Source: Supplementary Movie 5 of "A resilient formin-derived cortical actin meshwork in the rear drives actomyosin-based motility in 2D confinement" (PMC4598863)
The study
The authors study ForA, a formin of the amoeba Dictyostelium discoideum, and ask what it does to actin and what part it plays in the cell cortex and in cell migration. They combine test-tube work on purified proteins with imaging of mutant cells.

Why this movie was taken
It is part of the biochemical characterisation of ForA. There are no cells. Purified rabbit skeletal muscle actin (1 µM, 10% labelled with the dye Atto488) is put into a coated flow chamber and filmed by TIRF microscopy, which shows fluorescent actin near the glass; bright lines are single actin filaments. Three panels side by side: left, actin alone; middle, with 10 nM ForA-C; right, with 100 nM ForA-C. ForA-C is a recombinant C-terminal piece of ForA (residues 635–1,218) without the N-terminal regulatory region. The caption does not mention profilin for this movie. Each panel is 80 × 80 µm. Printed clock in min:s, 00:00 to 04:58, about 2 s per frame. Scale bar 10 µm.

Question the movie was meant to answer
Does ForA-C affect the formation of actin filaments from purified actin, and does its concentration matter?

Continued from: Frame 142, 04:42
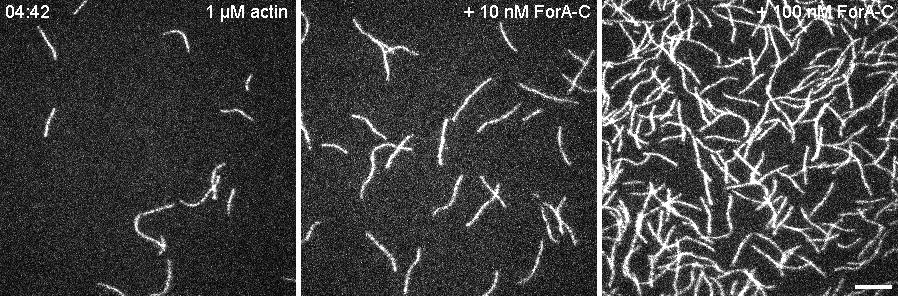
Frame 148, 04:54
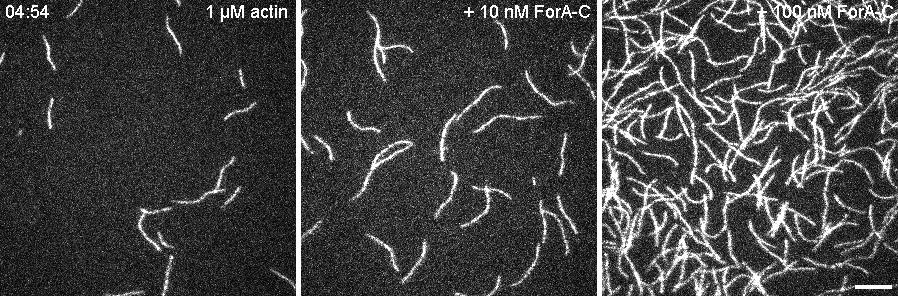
Contacts between existing filaments still dominate; barbed-end growth over 12 seconds would add only about 0.5 µm at the control rate. In actin alone, the chain of touching filaments lasts most of the interval, its joints flexing and one opening slightly near 04:52, so persistent, pivoting junctions need no ForA-C. A speck recurs at the left and a long filament enters at the lower edge, probably arrivals rather than fresh nuclei.

With 10 nM ForA-C, two central filaments touch, part by 04:46 and realign into one arc by 04:54, and the left-hand group narrows into a closely paired loop. At 100 nM, the 25–30 µm strand bends and its lower part breaks up, confirming separate pieces. A smooth U nearby persists throughout, so annealing or stable overlap is possible there.

Counts are now roughly twelve, twenty-five and, judged from total visible length, more than two hundred. The gap between actin alone and 10 nM has narrowed since the start, partly through arrivals, but the ForA-C dose order that fits nucleation holds.

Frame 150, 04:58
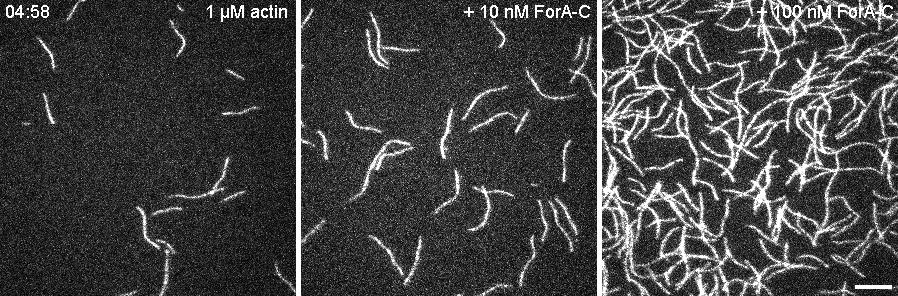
Contacts between existing filaments come apart over these four seconds; barbed-end growth would add only about 0.15 µm. In actin alone, the chain opens: its linking filament now lies free, while the hook touches the filament from the lower edge. With 10 nM ForA-C, the central arc separates again, and two other apparently continuous lines to its right and below resolve into pieces. Touching filaments explain this better than severing, since ForA-C-free chains open too. At 100 nM, the U persists, but its lower left lies in a bright tangle, so overlap remains as plausible as annealing.

Over the whole movie, the clearest effect of ForA-C is on filament number: about a dozen, twenty-five and probably more than two hundred. Elongation differs as well. Followed filaments grew about 40 nm per second in actin alone and with 10 nM ForA-C, but, in the first three and a half minutes, only about 20 with 100 nM. That fits ForA-C sitting on many barbed ends at the higher dose and slowing them without profilin. Dose-dependent nucleation, probably much of it before filming, remains the best reading for number; surface capture could contribute.

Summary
Purified actin assembles by slow nucleation followed by elongation, and ForA-C chiefly changes how many filaments appear. At 00:00 there was one filament in actin alone, five with 10 nM ForA-C and roughly fifty with 100 nM, so assembly probably began during mixing or loading. By 01:30 counts were about five, fifteen and well over one hundred. The main control filament grew from under 4 µm to about 14 µm by 04:20, about 40 nm per second, and filaments at 10 nM kept the same pace. Those followed at 100 nM grew about half as fast. Very short filaments became scarce at 100 nM, suggesting that much nucleation was early; in actin alone, short filaments that appeared after 02:30 grew steadily, so spontaneous nucleation continued, rarely. Later, loosely held filaments swung, bent, met and parted by thermal motion, while others arrived from solution. Counts ended near twelve, twenty-five and probably more than two hundred.

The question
Yes: ForA-C increases the number of actin filaments formed, and concentration matters. The movie answers this clearly for filament number but only partly for mechanism. The dose order is plain at 00:00 and 01:30, and holds to 04:58. Dose-dependent nucleation is the best reading. However, TIRF sees only filaments near the glass, some of which arrived already long, so surface capture could contribute. Severing is another way to raise number, but no clear break was seen. Each condition is one field, and the start of assembly was not filmed. The movie also suggests slower elongation at 100 nM, but does not show which ends carry ForA-C.

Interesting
First, filaments followed at 100 nM ForA-C grew about 20 nm per second, against about 40 at 10 nM and in actin alone. Formins without profilin slow barbed ends by 5–95% (PMC6056239), so at 100 nM ForA-C may occupy many ends and partly block them, while at 10 nM most ends grow free. Monomer depletion would also slow growth, but the slowing is present in the first 80 seconds and does not deepen. Confidence is moderate, because filaments in the crowded field are hard to follow. Labelled ForA-C and two-colour TIRF, with and without profilin, would test this.

Second, visible filament number at 00:00 rose about tenfold for tenfold ForA-C, and short filaments became rare later at 100 nM. Nucleation may scale with dose and be concentrated early, before nuclei or free ForA-C run down. Confidence is moderate to low, since loading delays could differ. Filming from mixing, with replicate doses and stabilised filaments counted from solution, would test it.

Third, a smooth U at 100 nM persisted near the end. It could reflect annealing or ForA-C-linked overlap. Confidence is low: contacts also lasted in actin alone, and similar lines separated. Mixing preformed filaments of two colours with ForA-C, at matched density, would distinguish these.

